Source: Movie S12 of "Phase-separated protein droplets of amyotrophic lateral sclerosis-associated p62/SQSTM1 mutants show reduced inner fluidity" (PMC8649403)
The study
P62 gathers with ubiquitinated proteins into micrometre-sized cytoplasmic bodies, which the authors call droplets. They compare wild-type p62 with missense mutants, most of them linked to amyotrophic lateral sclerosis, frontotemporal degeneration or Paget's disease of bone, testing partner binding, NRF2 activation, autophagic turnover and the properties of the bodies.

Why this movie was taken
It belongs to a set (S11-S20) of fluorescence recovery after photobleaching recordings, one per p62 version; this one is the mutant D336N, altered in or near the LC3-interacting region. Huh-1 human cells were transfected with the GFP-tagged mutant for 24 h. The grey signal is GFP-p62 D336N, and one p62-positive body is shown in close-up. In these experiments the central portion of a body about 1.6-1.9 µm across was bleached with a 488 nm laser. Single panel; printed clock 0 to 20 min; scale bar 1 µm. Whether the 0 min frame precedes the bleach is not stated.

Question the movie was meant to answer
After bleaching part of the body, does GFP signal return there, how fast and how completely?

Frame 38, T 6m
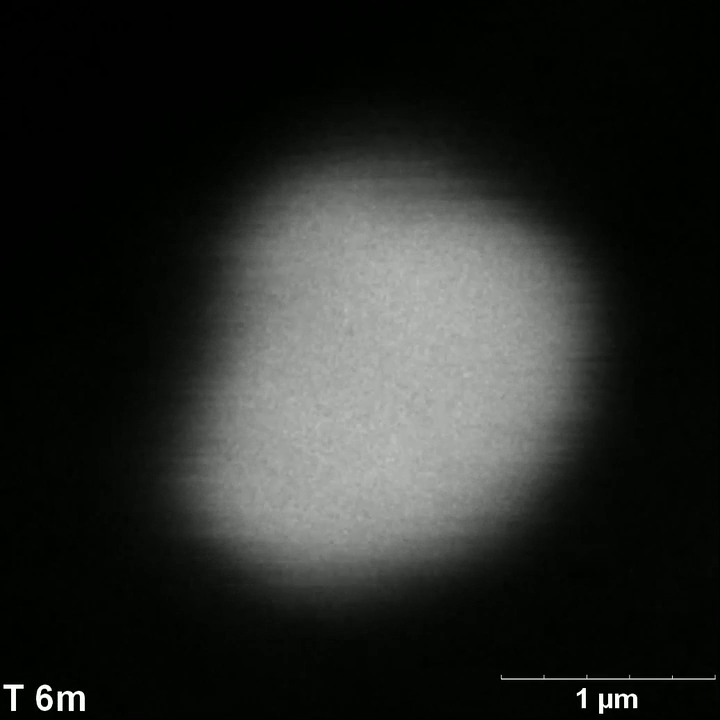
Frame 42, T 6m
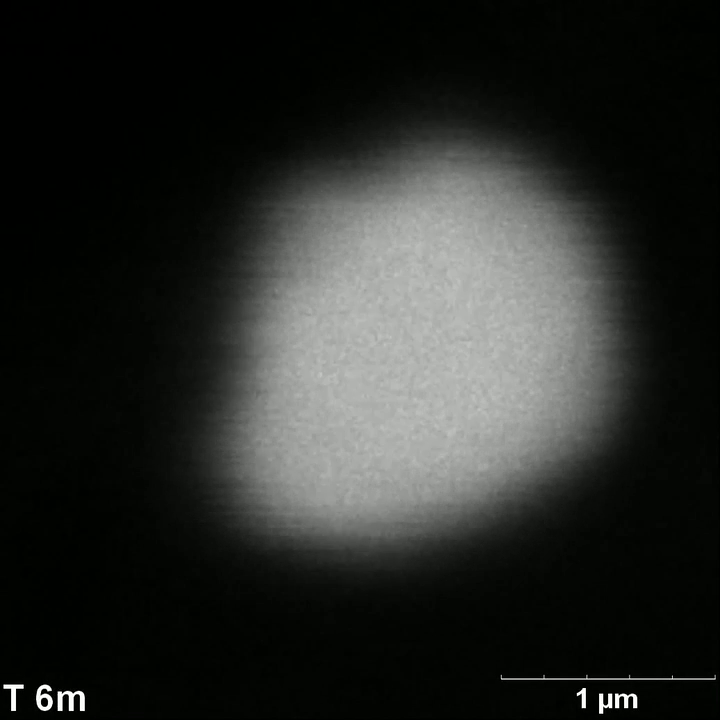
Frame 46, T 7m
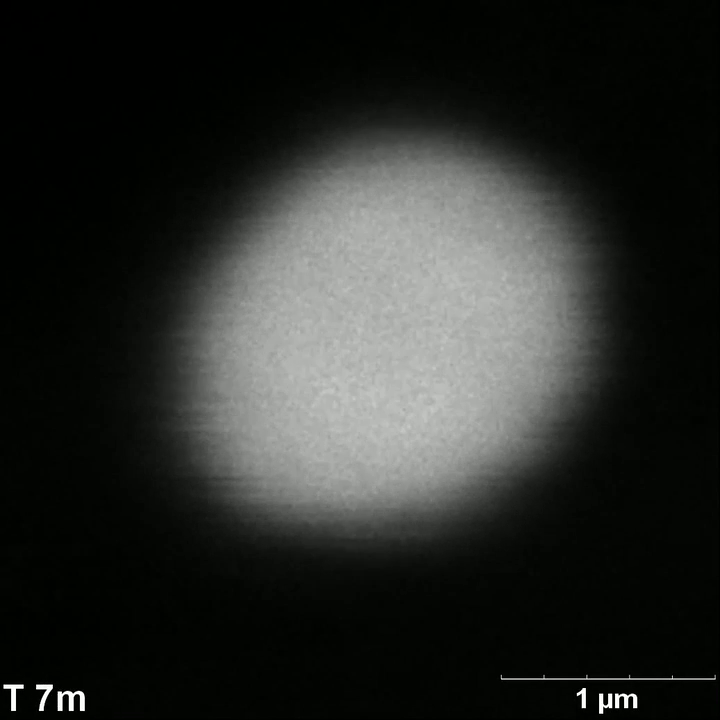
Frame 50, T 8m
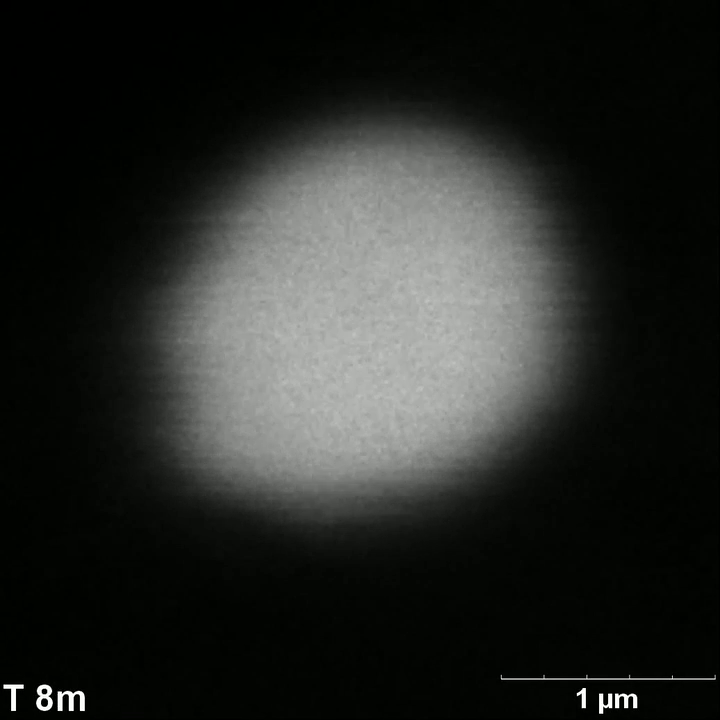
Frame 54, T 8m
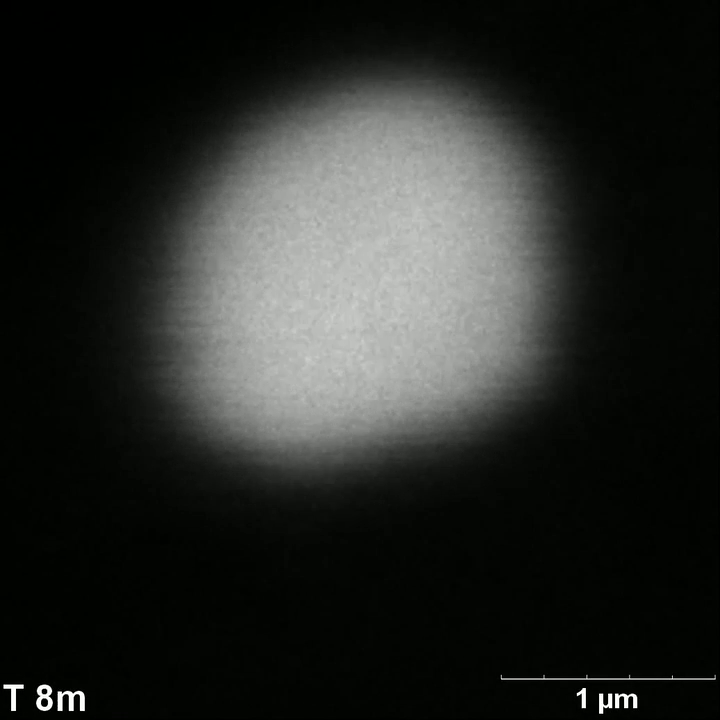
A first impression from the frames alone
A second, slower recovery stage: the already mixed body keeps brightening until about 14 min, then levels off. Seen: by frame 38 the bleached interior matches the rim, so internal mixing can no longer raise the signal. Yet by my notes' estimates the even interior climbs from about 79% to a little over 90% of pre-bleach by 13-14 min, then stays flat. Inference: molecules cross between body and cytosol more slowly than they mix inside, so entry through the surface, release at the surface or a small cytosolic pool could be rate-limiting. Separate rates for mixing and for entry would describe this mutant better than one recovery half-time. Rival causes are focus or tilt, which moved brightness by about 6% within minutes, imaging bleaching offsetting influx, and recovery of GFP from a dark state.

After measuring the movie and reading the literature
Bleached p62 body brightens throughout, not in stages
In this one p62 D336N body the bleached spot evened out with a half-time of about 1.6 minutes while the whole body brightened, from the moment of bleaching until about 14 minutes, from 57% to about 94% of its starting signal, which fits fresh protein entering from the cell but is not a separate second stage.

First, what could not be tested: S12 has no z-stack, in-focus unbleached neighbour or second colour, and the paper shows no whole-droplet bleach for D336N. Entry of protein from the cytosol is therefore inferred.

The brightening is real in this one body, but it is not a second stage. The bleach dimmed the whole body in the plane, to 57% overall, 73% at the rim and 8-9% in the spot. Mixing alone would leave an even body near 57%, if the plane represents the volume, and would lower the rim. Instead the rim rose to 92% and the total to about 94%. The total rose from the first post-bleach image and one exponential described it, half-time 3.1 min. The spot evened with the rim faster, half-time 1.6 min. The two processes overlap; the gain becomes obvious only when the spot has faded. From 6 to 14 min the interior rose from 0.83 to 0.92 and then stayed flat, also after correction for edge sharpness and area.

Several measurements speak against a broad claim. Brightening clearly slower than mixing appears in 1 of 5 movies; D337E and T350A show similar half-times for both, and W338A/L341A shows almost no gain. Brightening at 6-14 min repeats in 1 of 4 other movies, T350A. Among 5 steady unbleached D336N bodies in S2, one rose by 11%, as much as the late rise here, so focus or shape remains a serious rival for that part, though not for the rise from 57%. Background near the body rose by a fraction of a count, unexplained. The half-time is shorter than the paper's whole-droplet values, so axial mixing probably contributes early. Nothing identifies surface resistance, release or a small cytosolic pool as limiting.

The movie is also not typical of D336N. The average in Fig. 7 levels at about 0.6, and the D336N body in Fig. S3 keeps a visible spot to at least 12-16 min.

The source paper already names cytoplasmic influx and measures it by whole-droplet bleaching in other versions; slow exchange of p62 bodies is known, as are methods and theory that separate the rates. New here is only the D336N case. One narrow point merits a check: in 3 of 3 low-plateau movies, referring the spot to the rim raises the mobile fraction (0.64 to 0.87, 0.64 to 0.79, 0.74 to 0.90), though all three stay below wild type (0.97) and mix more slowly. Unreplaced whole-body loss may thus explain part, not all, of the apparent loss of inner fluidity in these single bodies.

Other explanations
Focus, tilt or 3D shape change (about 25% for the 6-14 min part, under 5% for the total rise). For: in S2, 5 of 9 unbleached D336N bodies are steady (CV 3-4%), yet 1 of those 5 rises 11%, equal to the relative late rise here, and another falls 11%; the other 4 vary far more (CV 14-62%). Against: the rise is steady, stops, and survives sharpness and area covariates. These are imperfect focus proxies.
Axial mixing from out-of-plane material (about 30% as a contributor early, about 5-10% after 6 min). For: bleach depth along z is unknown. Against: lateral mixing is about 93% done by 6 min.
GFP dark-state recovery (about 5% as main cause). For: a recognised FRAP artefact (PMC4169462, search abstract; reading it returned no passages). Against: W338A/L341A under the same stated protocol shows almost no total gain, 0.81 to 0.84, though its bleach was shallower.
Gain or background change (about 10% as a contributor). Surroundings did not fall at the bleach (right side 2.30 to 2.37 counts) but later rose to about 2.9, left side 1.36 to about 2.2. Near-black, contrast-adjusted values; halo is possible. Not resolved.
Imaging bleaching balancing entry at the plateau: untested at this zoom; S2 slopes have both signs.

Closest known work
Nearest: PMC8649403 (opened, source): slow whole-droplet refilling in wild type and four other versions, and influx named as a factor. Left as new: only the D336N case, and both rates taken from one partial bleach of one body.
PMC5939046 (opened, passages): p62-GFP bodies in Atg12-/- cells recover slowly but almost completely, read as exchange with cytosol or other bodies.
PMC7782522 (opened, passages): GFP-p62 in Huh-1, recovery 9.2 min; mixing and entry not separated in the passages read.
PMC11864674 (opened, passages): authors' commentary, influx of mutants unchanged, inner fluidity reduced.
PMC9758202 (opened, passages): half-bleach method separating internal mixing from exchange across an interface barrier, other proteins; it looks for a dip in the unbleached part.
PMC11424094 (opened, passages): theory of dilute-phase, internal or interface-limited exchange; no p62 in the passages read.
PMC8580480, PMC13645380: search abstracts only.

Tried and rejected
Percentile contrast was dominated by edge blur (floor 0.37) and replaced by a spot/rim ratio. Half-maximum area was rejected because it depends on the hole. The first T350A spot/rim ratio failed (no pixels met the distance rule; traceback); a size-scaled version worked for all five. T350A integrated fit (half-time 23 min) and the wild-type integrated rate (1.1+-0.5/min) are poorly fixed. Neighbouring bodies leave the plane or frame and were not used as references. A general claim that entry is slower than mixing was dropped: 1 of 5 movies shows it clearly. A claim that spot and rim converge in all mutants was dropped after a check.

